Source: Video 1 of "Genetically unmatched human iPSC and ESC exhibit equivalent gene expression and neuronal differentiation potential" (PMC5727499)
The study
The authors compare a human embryonic stem cell line (H9 ESC) with genetically unmatched human induced pluripotent stem cells (iPSC, reprogrammed from dermal fibroblasts with episomal DNA). They compare gene expression, differentiation into neural progenitors and motor neurons (MNs), and the function of the resulting neurons.

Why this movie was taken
It is part of a neuromuscular junction function (contractility) assay. Mouse C2C12 cells in 96-well plates were switched to DMEM with 2% FBS for 3-4 days to form myotubes; stem-cell-derived MNs were then seeded on top in motor neuron maintenance medium and observed after 4 days of co-culture. From the file and legend order this is probably the ESC-MN co-culture (the other video being iPSC-MN), but no label in the frames confirms it. Single panel, transmitted light without a fluorescent marker, Leica DMi8 microscope. Nothing in the frames labels which cells are myotubes or MNs. Frame interval, playback speed and scale are not given; no clock or scale bar is visible.

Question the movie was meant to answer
How do the myotubes behave when co-cultured with these motor neurons: do they move or change shape during the recording, and if so which ones, where and how often?

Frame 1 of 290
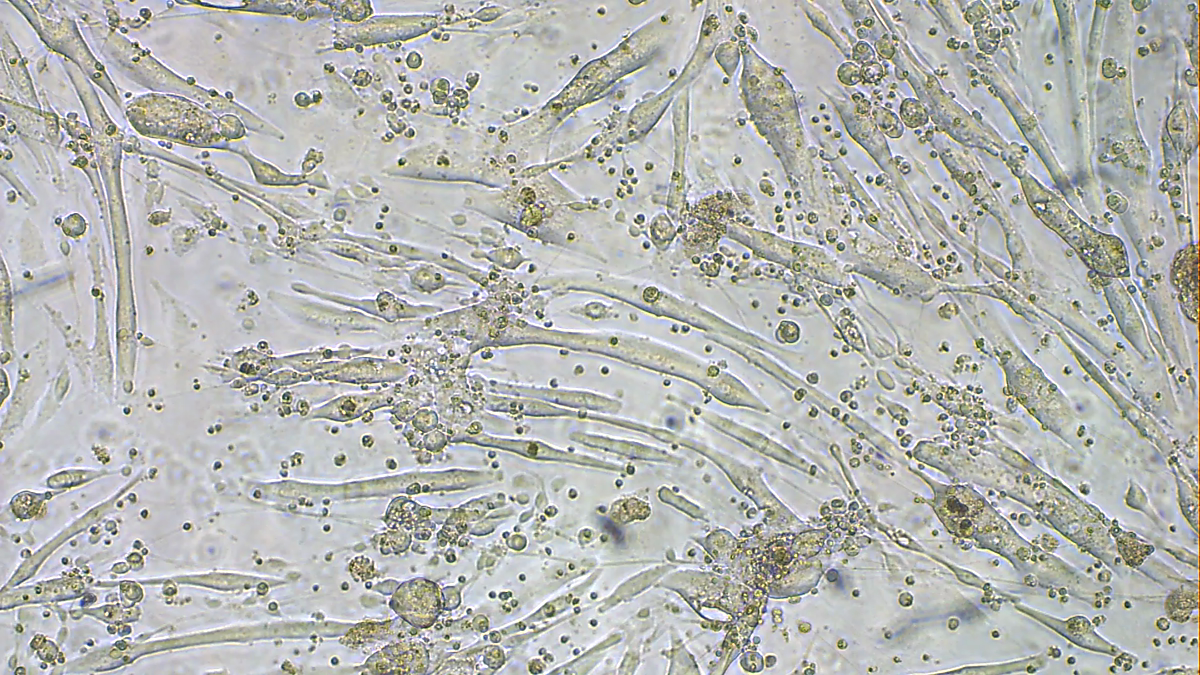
This is a nerve-muscle co-culture, built to ask whether human stem-cell-derived motor neurons can drive muscle. Low serum pushed the C2C12 myoblasts out of the cell cycle and into fusion, and the resulting myotubes have differentiated here into long, tapering cells, many aligned in parallel. Some are slender and smooth-edged, whereas others are swollen and granular, probably stressed or overlain by other cells. Rounded cells and granular clusters sit on and between the myotubes; they probably include seeded neurons, but also unfused or dying cells. A few hair-thin processes crossing bare substrate near the central myotubes could be neurites, though without a marker thin myoblast extensions are equally possible.

At a working neuromuscular junction, the axon releases acetylcholine, nicotinic receptors depolarise the muscle membrane, and voltage sensors trigger calcium release from the sarcoplasmic reticulum. Calcium then lets myosin pull on actin, so an activated myotube should shorten and relax within about a second, tugging on its attachments and neighbours. The recording tests for such twitches. C2C12 myotubes can also contract without nerve, so movement alone would not prove innervation.

At this moment the myotubes are extended and apparently anchored, but one still frame cannot tell rest from activity.

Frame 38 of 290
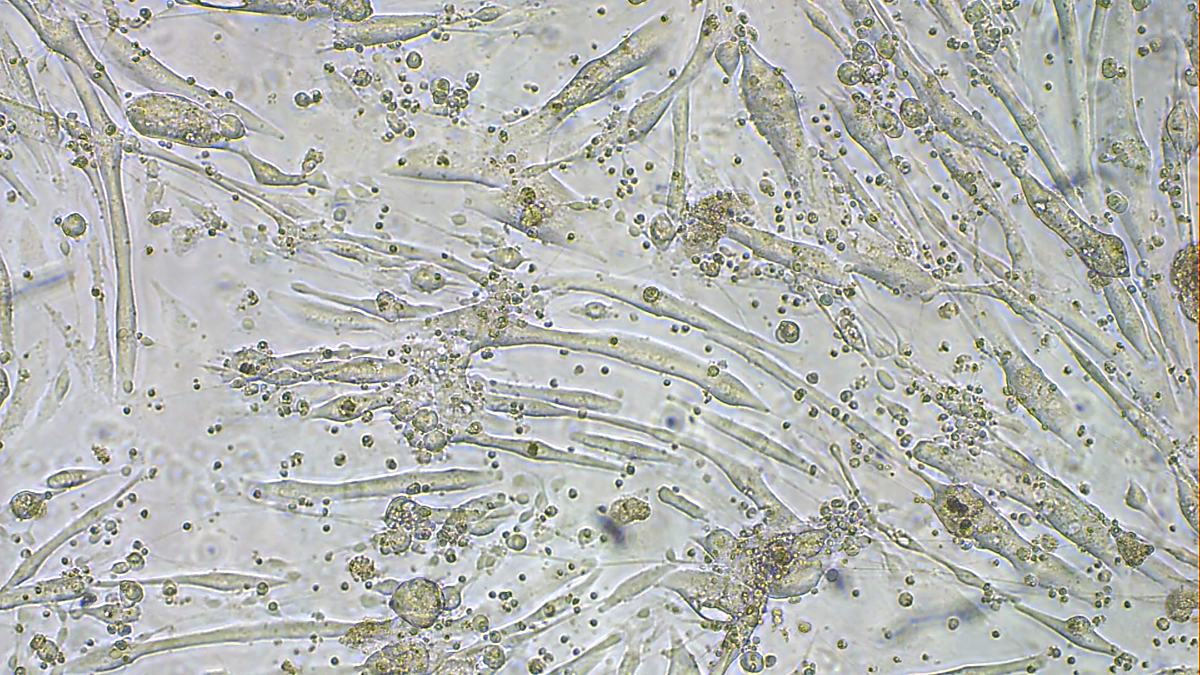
Some myotubes are already contracting, in small regular beats, while most of the culture stays still. On the crowded side, two broad, granular myotube segments lying in line each draw in toward their own centre near frames 3, 16 and 30 and spread back within a few frames. A granular myotube beside the large round cell on the sparser side does the same near frames 4, 16 and 28. Each beat is tiny, well under a tenth of a fibre's width, but it repeats and always reverses, which crawling or swelling would not do.

That is what calcium cycling should produce: release from the sarcoplasmic reticulum engages the sarcomeres, reuptake frees them, and stretched attachments pull the cell out again. The two crowded-side segments beat together to within about a frame, so they are probably parts of one long fibre, electrically coupled, or driven by the same input. The other site keeps a slightly shorter interval, about 12 frames against 14, so no single signal paces the whole culture.

The central long myotube, its granular cluster and the isolated myotube below stay at rest. C2C12 myotubes are known to contract spontaneously in culture (PMC12108711), so a regular beat does not show innervation.

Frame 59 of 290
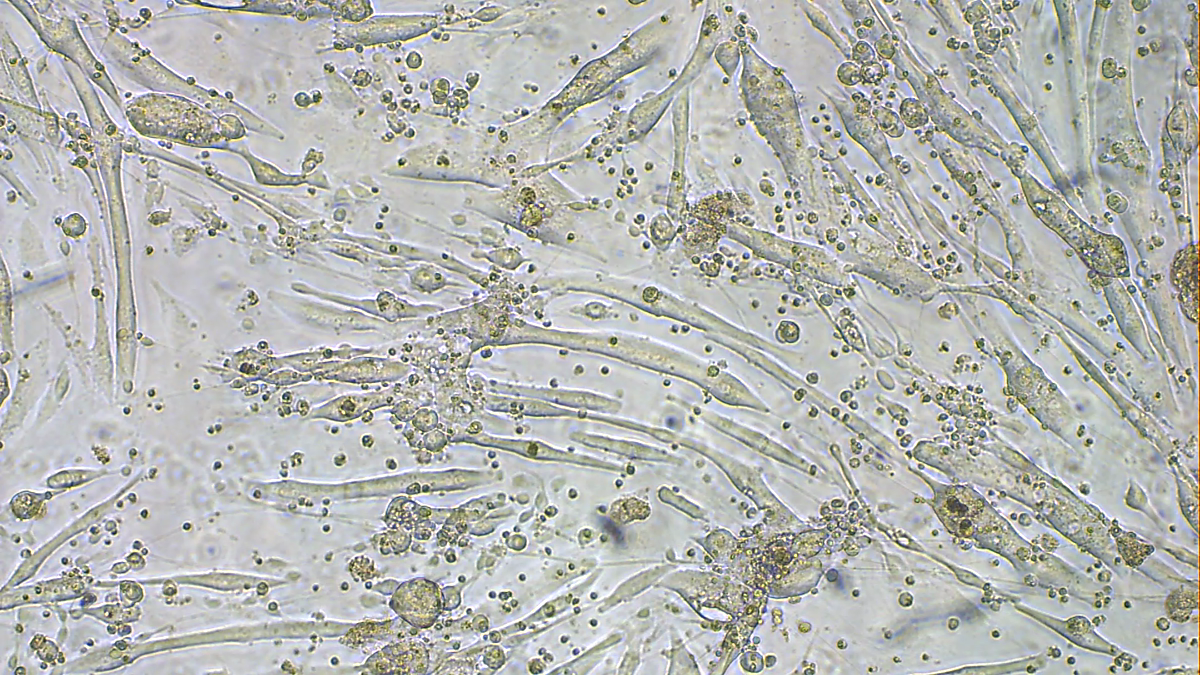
The central myotube contracts at the end of this interval. At frame 58 the vacuole-rich cluster and its attached cells are pulled sharply toward the fibre's broad end, while the shaft on the other side of that end is drawn back toward it, so the movement converges on the broad end. The largest displacement is about a tenth of the fibre's width and is still held at frame 59. An abrupt pull from both sides fits calcium release engaging sarcomeres in that end. The far tip does not move, so it is firmly anchored or outside the active zone. Neighbouring fibres touching this region are tugged slightly, probably passively.

Another fibre fires earlier: at the sparse edge, the fibre running past the swollen granular cell shifts along its own axis at frames 42 to 44 and returns by 45. The crowded-side pair beats again near 44 and 58, and the granular myotube beside the large round cell near 41 and 53.

Several myotubes are therefore contractile, on different schedules. Independent timing argues against one drive to the whole culture, but separate neurons and separate muscle pacemakers would both produce it.

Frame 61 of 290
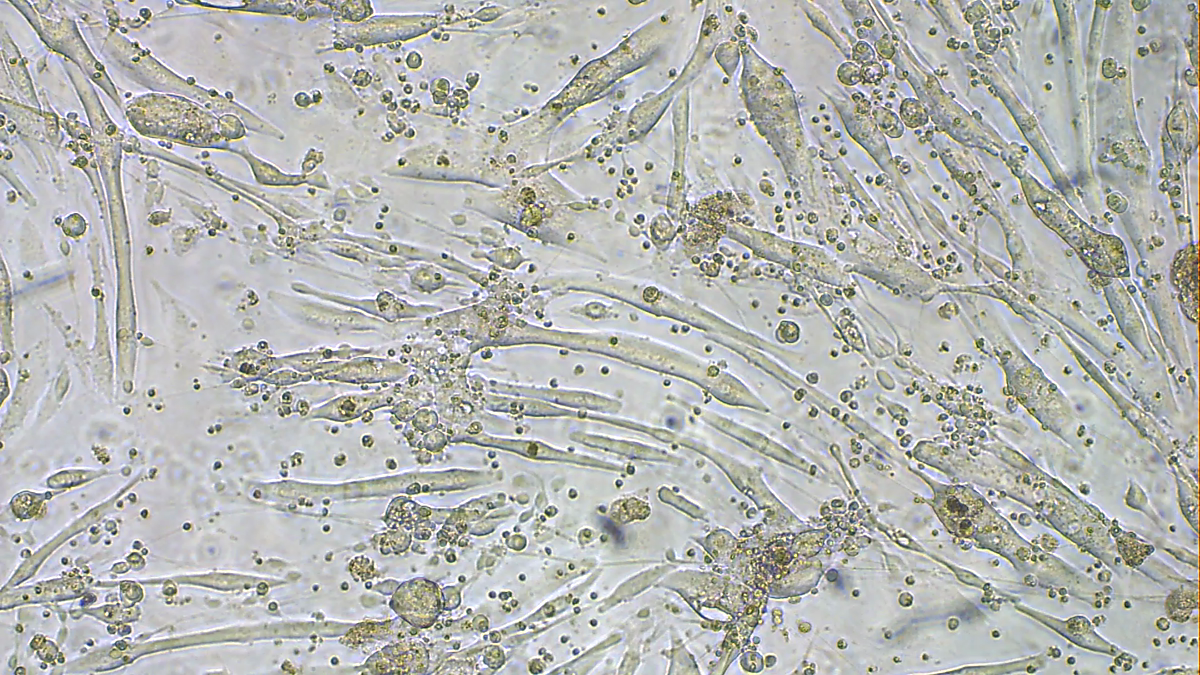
The central myotube relaxes from the contraction that began at frame 58. The vacuole-rich cluster and the cells riding on it, still pulled toward the broad end at frame 59, have gone back more than a third of the way by frame 60 and about four-fifths by frame 61, and the shaft slides back in the opposite direction. The return is slower than the pull, which took about one frame. That asymmetry is expected of muscle: calcium release is abrupt, whereas relaxation waits for calcium to be pumped back, for cross-bridges to detach and for stretched adhesions and neighbours to pull the fibre out.

The neighbouring fibres tugged by this pull settle back with it, so they probably moved passively. The crowded-side pair is also completing its own relaxation, while the isolated myotube below keeps its length.

A complete pull and recoil within about four frames makes this a twitch and not a sustained contracture. One such event cannot show whether a motor neuron or the muscle itself triggered it.

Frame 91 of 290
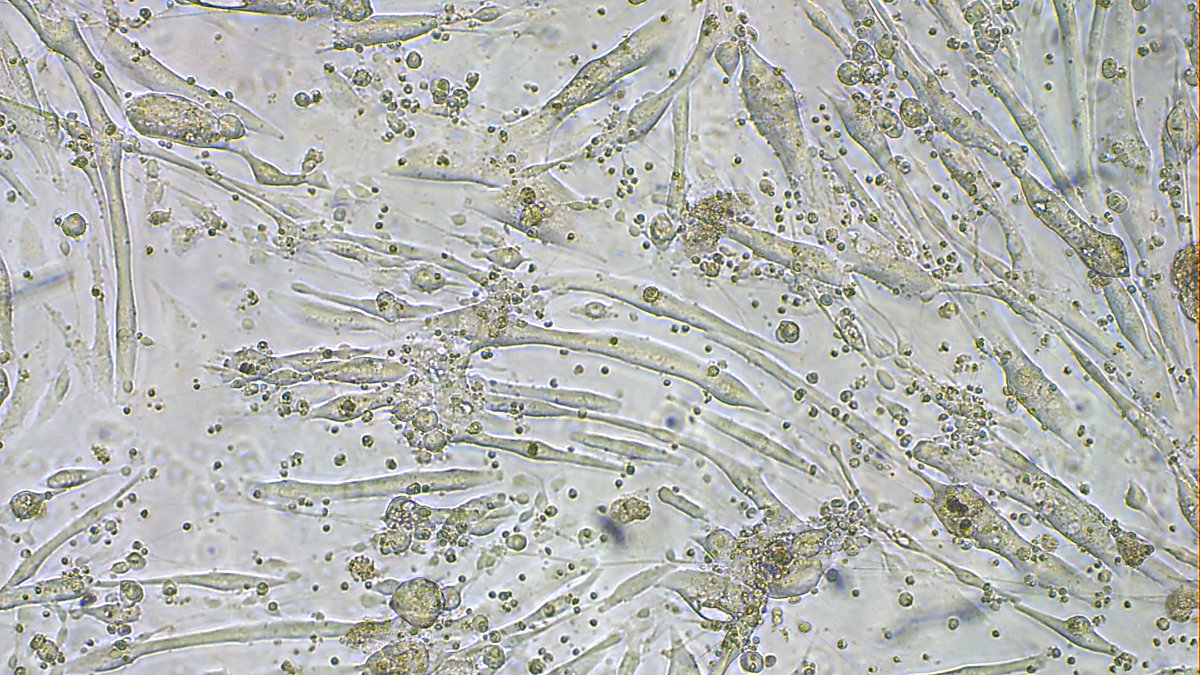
The central myotube rests through this interval after its twitch, while two other sites keep beating. On the crowded side, the paired granular segments draw in together near frames 73 and 87, keeping the roughly 14-frame spacing they have had since the start. The granular myotube beside the large round cell contracts near 65, 77 and 90, holding its own spacing of about 12 frames. Because the spacings differ, the two sites drift in and out of step, which is what independent oscillators do.

Such steadiness over several cycles fits a pacemaker, either a regularly firing motor neuron or the muscle's own membrane and calcium store cycling. C2C12 myotubes contract without nerve (PMC12108711), so regularity does not decide between them.

At the sparse edge, the long, straight myotube, the fibre that fired near frame 43 and the cells at their junction hold their places. The isolated myotube below the cluster also keeps its length. Some fibres therefore beat steadily, others fire rarely, and others not at all: excitability or input differs from fibre to fibre in one dish.

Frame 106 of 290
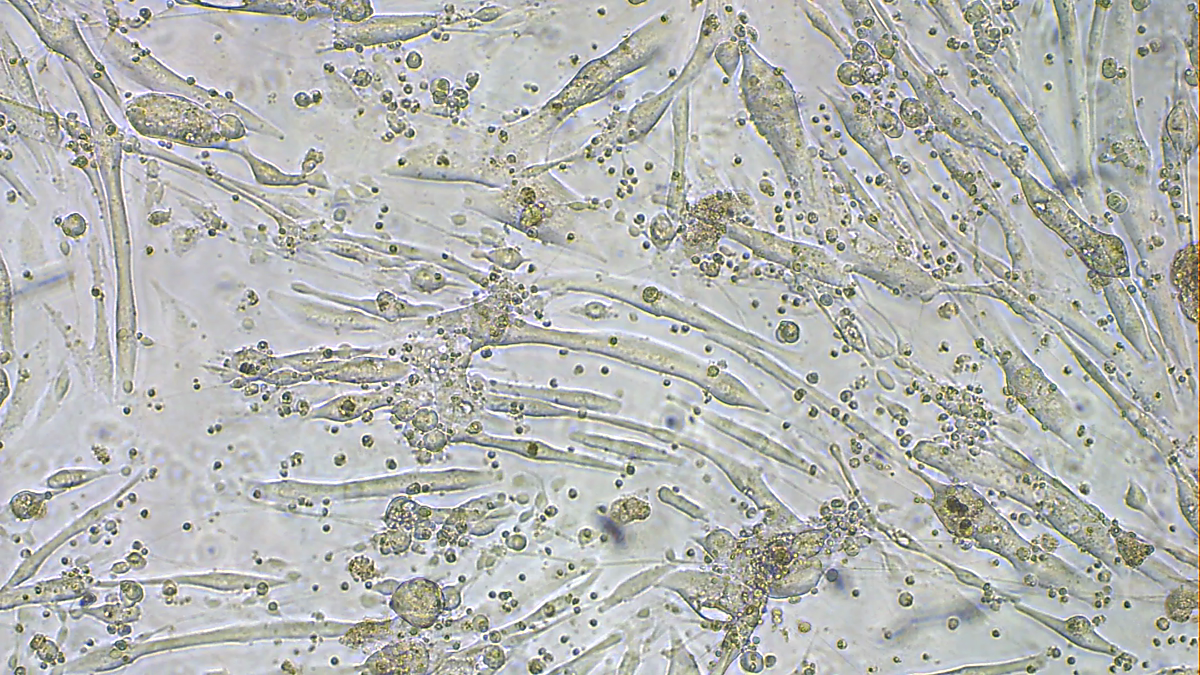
The central myotube twitches again, at frame 105, about 47 frames after the first. The vacuole-rich cluster is pulled toward the fibre's broad end in a single frame, the shaft is drawn back toward it from the other side, and the pull is held at frame 106. It matches the frame 58 event in site, direction and size, so the same sarcomeres are probably engaged each time, up to a similar limit. That repeatability fits an all-or-none trigger, such as an action potential releasing calcium through this part of the fibre. The tapered tip and the isolated myotube below stay in place, whereas fibres touching the broad end are tugged slightly.

The crowded-side pair beats near 101, and the granular myotube beside the large round cell near 102, each on its own schedule. The central pull comes about four frames after the pair's beat, whereas at frame 58 the two coincided. The central fibre is therefore not locked to that pacemaker.

Neither the repetition nor the steady amplitude identifies a motor neuron as the trigger, since spontaneous muscle action potentials would look the same.

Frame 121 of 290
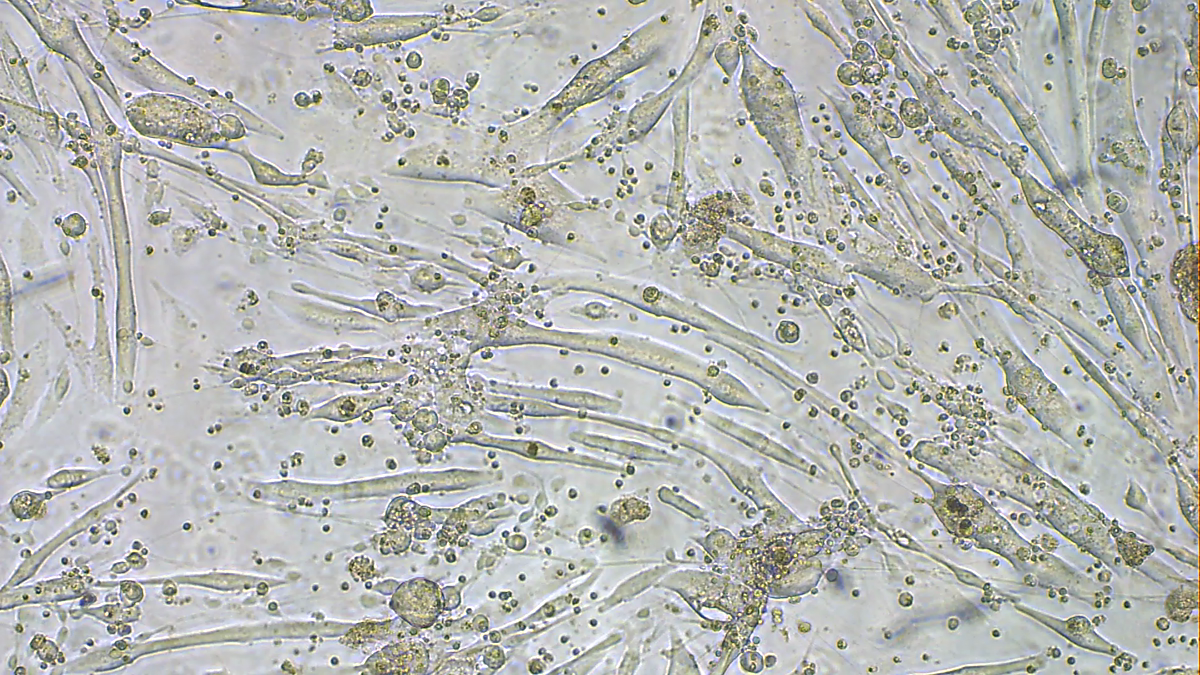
The central myotube relaxes from its second twitch and then rests. The vacuole-rich cluster, pulled toward the broad end at frame 106, has gone back more than a third of the way by 107 and most of the way by 108, with a small remainder creeping back over several more frames. The quick fall probably marks calcium reuptake and cross-bridge detachment, and the slow tail the viscoelastic recovery of the cluster and adhesions that had been stretched. Relaxation after the first twitch had the same course.

The tapered tip stays anchored, and the isolated myotube below keeps its length. The crowded-side pair beats once, near frame 115, and the granular myotube beside the large round cell once, near 114. Both keep their usual spacing, undisturbed by the twitch, so the central fibre does not reset them, and no excitation visibly spreads between these sites.

Uncoordinated activity of this kind would arise if each active fibre had its own excitable membrane or its own neuron. It argues against electrical coupling across the whole culture, but it does not tell nerve from muscle.

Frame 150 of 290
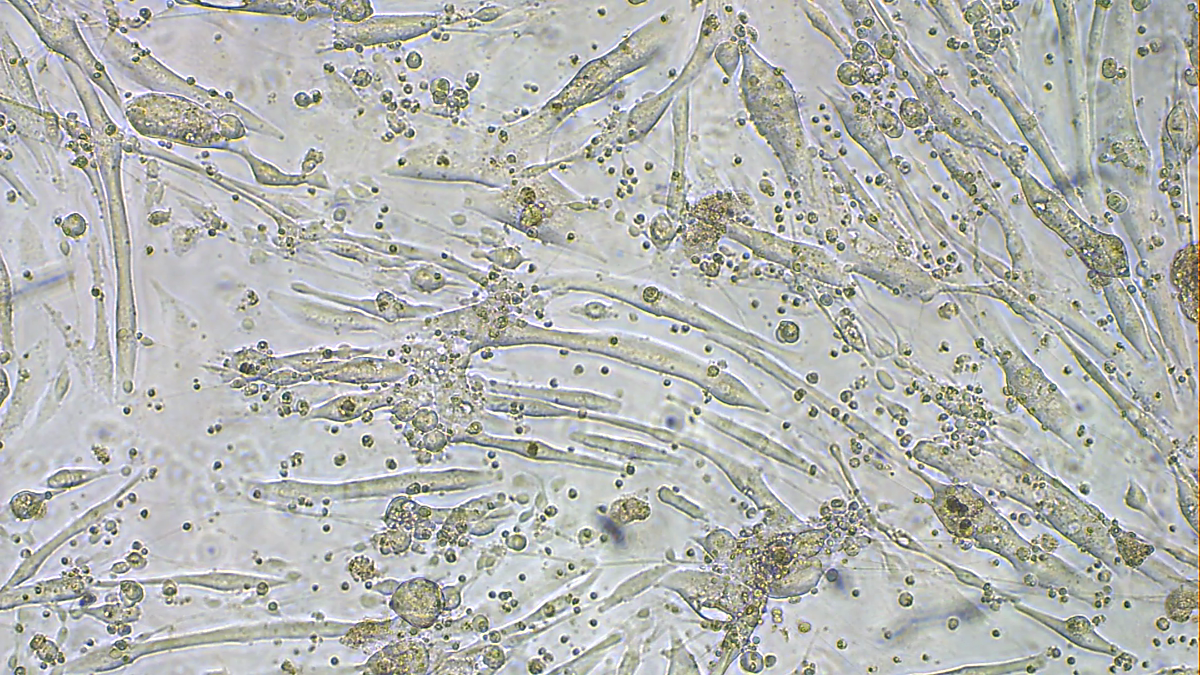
The central myotube rests throughout this interval, with no twitch since frame 105, while two pacemaking sites continue. The crowded-side pair draws in near frames 129 and 144, still about 14 frames apart, and its two segments shorten within about a frame of each other every time. The granular myotube beside the large round cell contracts near 126, 138 and 150, about 12 frames apart. Neither rhythm has visibly changed since the start of the recording, so calcium stores and energy supply seem to keep up with this pace.

The central fibre's larger twitches have so far been few, whereas these beats are small and frequent. A weakly loaded, strongly excitable region may fire often with little movement, and a fibre that fires rarely may simply have a higher threshold or sparser input.

At the sparse edge, the straight myotube, the slender one slanting toward the small spindle cell and the isolated one below the granular cluster keep their tips in place. Nothing separates nerve-driven from intrinsic rhythm here, because neither nerve firing nor acetylcholine action is reported.

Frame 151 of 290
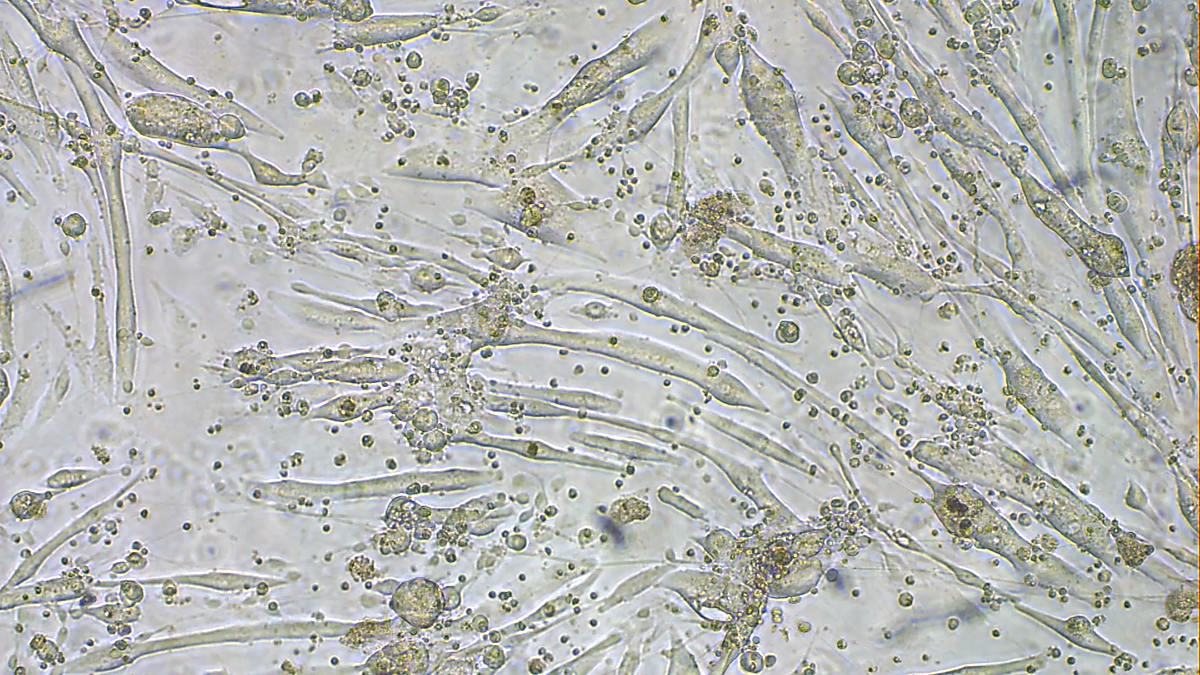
The central myotube begins its third twitch. In this single frame step the vacuole-rich cluster and the cells riding on it are pulled toward the fibre's broad end, while the shaft on the opposite side is drawn back toward it. The converging movement reaches nearly full size at once, about a tenth of the fibre's width, as in the earlier pulls at frames 58 and 105. The far tip, the sparse-edge fibres and the isolated myotube below keep their places, which rules out a stage shift or refocusing of the whole field.

So abrupt a start fits calcium release spreading quickly through the active end and engaging many sarcomeres together. The interval since the last twitch is 46 frames, almost the same as the 47 before it, so this fibre may also have a slow rhythm of its own. The granular myotube beside the large round cell is only relaxing from its own beat, and the crowded-side pair is between beats, so neither shares this event. Nerve-driven and spontaneous activation remain equally possible.

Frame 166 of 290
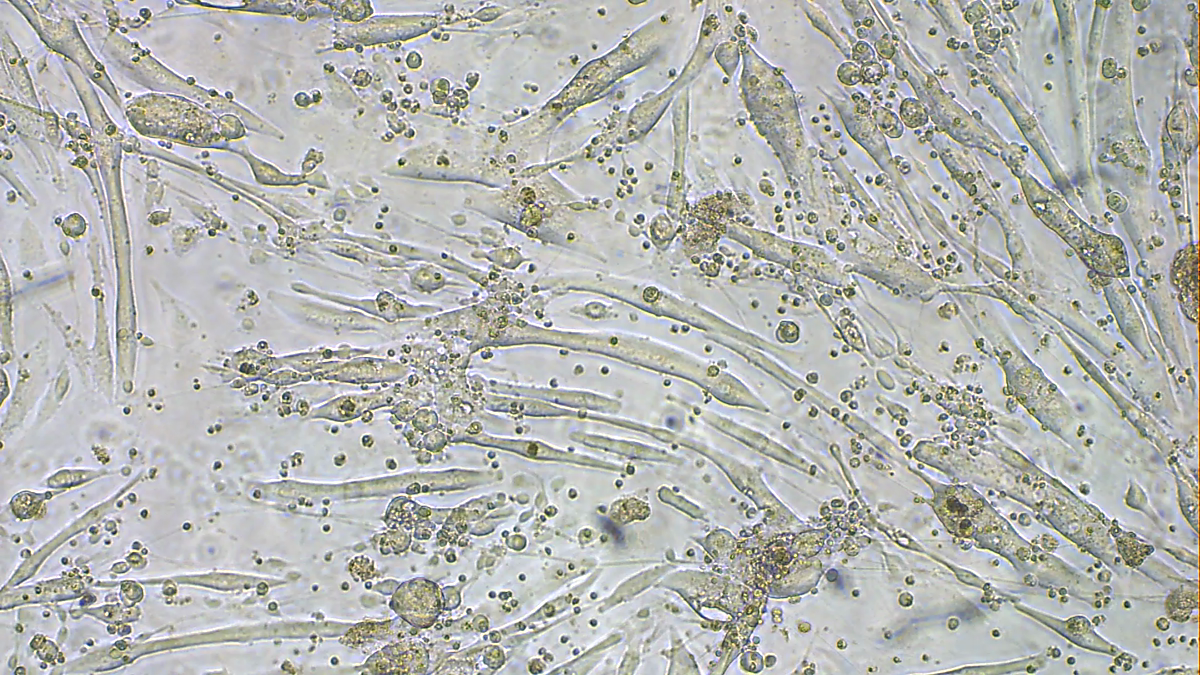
The central myotube completes its third twitch and relaxes. The pull toward its broad end peaks at frame 152, is partly released at 153 and is mostly gone by 154, after which the vacuole-rich cluster settles slowly back to its resting place. The twitch is therefore short, with a rise of about a frame and relaxation over the next few. This fits calcium being pumped back into the sarcoplasmic reticulum, letting cross-bridges detach while stretched cluster and adhesions pull the compliant region out again. The tapered tip and the isolated myotube below stay in place, and the short myotubes across the cluster are only tugged slightly.

The crowded-side pair beats near frame 157, and the granular myotube beside the large round cell near 162. Both keep the spacing they had before the twitch, so the central fibre's activity does not disturb them.

Three matching twitches at one site, beside two steady beating sites, show that several myotubes here have working contractile machinery. What triggers each of them, a motor neuron or the muscle's own excitability, is not reported.

